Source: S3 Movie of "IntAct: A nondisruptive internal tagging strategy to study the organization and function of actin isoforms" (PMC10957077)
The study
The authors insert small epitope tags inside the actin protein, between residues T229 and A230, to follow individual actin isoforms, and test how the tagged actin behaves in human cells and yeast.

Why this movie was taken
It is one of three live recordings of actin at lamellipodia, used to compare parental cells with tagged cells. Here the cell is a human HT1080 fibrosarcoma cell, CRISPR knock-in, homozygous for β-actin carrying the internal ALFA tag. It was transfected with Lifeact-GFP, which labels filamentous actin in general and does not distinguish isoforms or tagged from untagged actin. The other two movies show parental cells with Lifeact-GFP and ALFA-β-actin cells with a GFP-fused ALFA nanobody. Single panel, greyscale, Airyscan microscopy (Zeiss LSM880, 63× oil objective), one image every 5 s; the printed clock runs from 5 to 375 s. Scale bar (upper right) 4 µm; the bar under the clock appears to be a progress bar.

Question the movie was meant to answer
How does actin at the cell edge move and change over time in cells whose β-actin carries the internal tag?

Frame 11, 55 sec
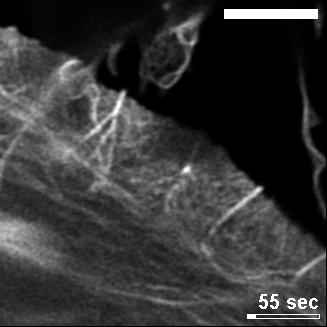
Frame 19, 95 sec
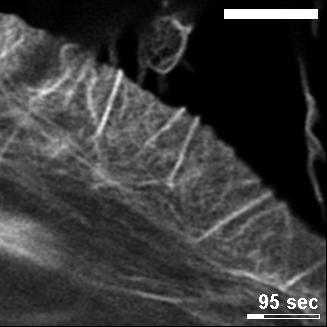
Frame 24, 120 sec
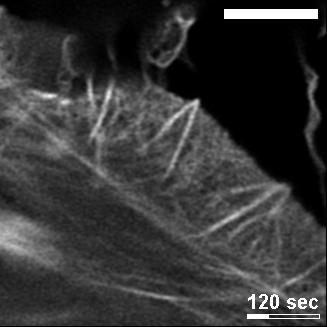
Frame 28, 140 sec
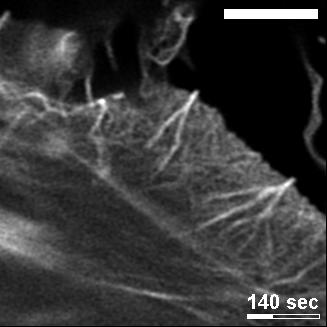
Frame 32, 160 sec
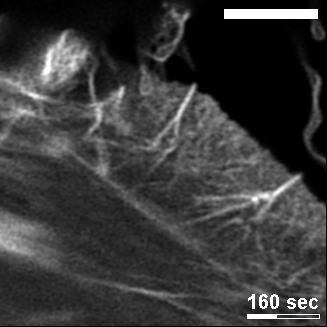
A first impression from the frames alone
Each local lifting episode comes with a bright actin node or clump at the presumed hinge, and at the first site the buckle comes first. Seen: in four separate episodes the front sheet dims while actin brightens at the rear limit of the dim zone: about 55 s, 150 s, 180 s and 255-275 s. In the first, a kink on the shaft is clear by 35 s, before the sheet dims at about 50-55 s. The node outlasts the dimming at 65-85 s, 160 s and 280-290 s and drifts rearward, so a bundle seen end-on cannot be the whole explanation. Established: rearward flow can load bundles in compression when their rear is held back. Inference: a buckling bundle may act as the hinge or trigger that folds the sheet upward, compacting actin there, rather than lifting arising only from lost adhesion. The notes treat knots and lifting mostly as separate events.

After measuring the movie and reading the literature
Some actin spikes knot where edge lifts
In one cell, two of three clear moments when a patch of the front edge dimmed, probably by lifting out of focus, left a bright actin knot on a spike at the back of the patch, but knots also formed without dimming and the early kink was not where the knot formed.

The evidence does not support the general claim. A compact actin knot sits at the rear rim of the dim patch in 2 of 3 clear short dimming episodes, in one cell. Shifting the knots in time against the dimming gives 1.2 of 3 by chance (p=0.34), and 4 of 7 scored knots arise with no dimming nearby. Edge height, exact order and cause cannot be tested in a single plane every 5 s.

The front of this tagged HT1080 cell is a thin sheet ribbed with microspikes. At frames 10-11, 36-37 and 50-55 a patch falls to 0.3-0.4 of its usual brightness and recovers; a weaker dimming at 60-75 was not listed, and the claimed one at frame 30 is a single weak frame. Because the outline stays and the sheet can return within one frame, I infer brief lifting.

In the first episode a knot forms on a microspike at the rim. It holds about 0.4 of the shaft's actin, up from roughly 0.15-0.2 before, for 30 s after the sheet is back, with no rise in total, and drifts inward at about 1.7 µm/min, near the flow in Fig 4C. In the late episode knot and dimming start together; the share rises from about 0.4 to 0.8 with a flat total, then falls within 20-30 s of recovery.

The proposed order fails on inspection. The kink visible from frame 6 and the knot are two parallel tracks 0.5-0.9 µm apart; the knot, not the kink, lies at the rim. At frames 36-37 there is no knot, and the share of shaft signal rises and reverts simply because the front half dims, a warning about that measure. At frame 30 the spot was already bright where several bundles meet. At frames 60-75 a microspike inside the patch has no knot, though a flanking tip does.

The parental movie never dims, so it cannot test the link. The nanobody movie lifts and shows curled rear ridges, but by eye no microspike knots at the rim.

My best account is ordinary ruffling in which an embedded bundle is sometimes sharply folded at the rim and swept in. A standing stub seen from above would look the same. Focus also inflates brightness: a control bundle and sheet brighten at frames 8-13.

The paper uses the movie for flow speed and prints the 50 s still without comment. Buckling lamellipodial bundles (PMC7296148) and spiked ruffles folding back (PMC11507850) are already described; a knot outlasting the dim patch is the small remainder.

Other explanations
(1) Projection only: a shaft crossing focus steeply looks like a spot. Supported by the retreating bright segment in f8-11, by EP3, where share rises with no real node and reverts at once, and by EP4's falling share after return. EP1 at f12-18 argues against full flattening, but a stub left standing and riding the flow would look identical. About 25% as the whole account; a likely contributor in all.
(2) Bundle convergence or zippering independent of lifting: best account of EP2 (about 70% there) and of some no-dimming nodes; poor for EP1.
(3) Buckled bundle triggers and hinges the lift: one case has a kink first, at the wrong place; EP4 is simultaneous; EP3 has no node. About 7%.
(4) Chance overlap of frequent knots and dimming: the time-shift null allows it (p=0.34), though the exact placement at the rim in EP1 and EP4 was not in that test.
(5) Focus, gain or saturation artefact: control bundle (114 to 177) and sheet (66 to 95) also brighten at f8-13 and nodes clip a few pixels; this cannot give the persistent EP1 share. About 5%.
(6) New assembly at the node: shaft totals do not rise in EP1 or EP4. About 3%.

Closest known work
Nearest: PMC7296148 (passages read). Same: bundles embedded in fibroblast lamellipodia drift with flow, fuse, buckle, break and re-embed, with actin folds set back from the edge that bend bundles. Different: no bright knot at the rim of a dimming or lifting patch in the passages read.
PMC11507850 (passages read). Same: linear ruffles with spikes and veil fold backward, within about 1 min. Different: no actin knot at the fold.
PMC7239657 (passages read). Same: cites lamellipodia lifting rearward in ruffling under excess Ena/VASP. Different: filament architecture, not a bundle hinge.
PMC8960877 (passages read). Same: buckling actin shafts. Different: free filopodia, no sheet.
PMC8553091, PMC8042924, PMC8355319: abstract openings only.
Left as new: a compact knot at the rim of a transiently dim patch, lasting after recovery (clear in one episode, shorter in a second).

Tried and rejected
Drift, repeated or spliced frames, bleaching: no sign. Retraction and regrowth for EP1: rejected, outline and a signal of about 30 over 0 persist. Kink equals node: rejected by separate tracks. Node in every episode: rejected (EP3; interior microspike at f60-75). Node specific to lifting: rejected (4 of 7 scored tracks have no dimming). Time-shift association: not significant, 2/3 against 1.2/3, p=0.34; few episodes, one cell. Band-wide compaction of sheet at the EP1 rim: not seen, bundle-free sheet stays in its usual range. Share of shaft actin as a stand-alone proof of compaction: rejected, since EP3 shows it rises from dimming alone.

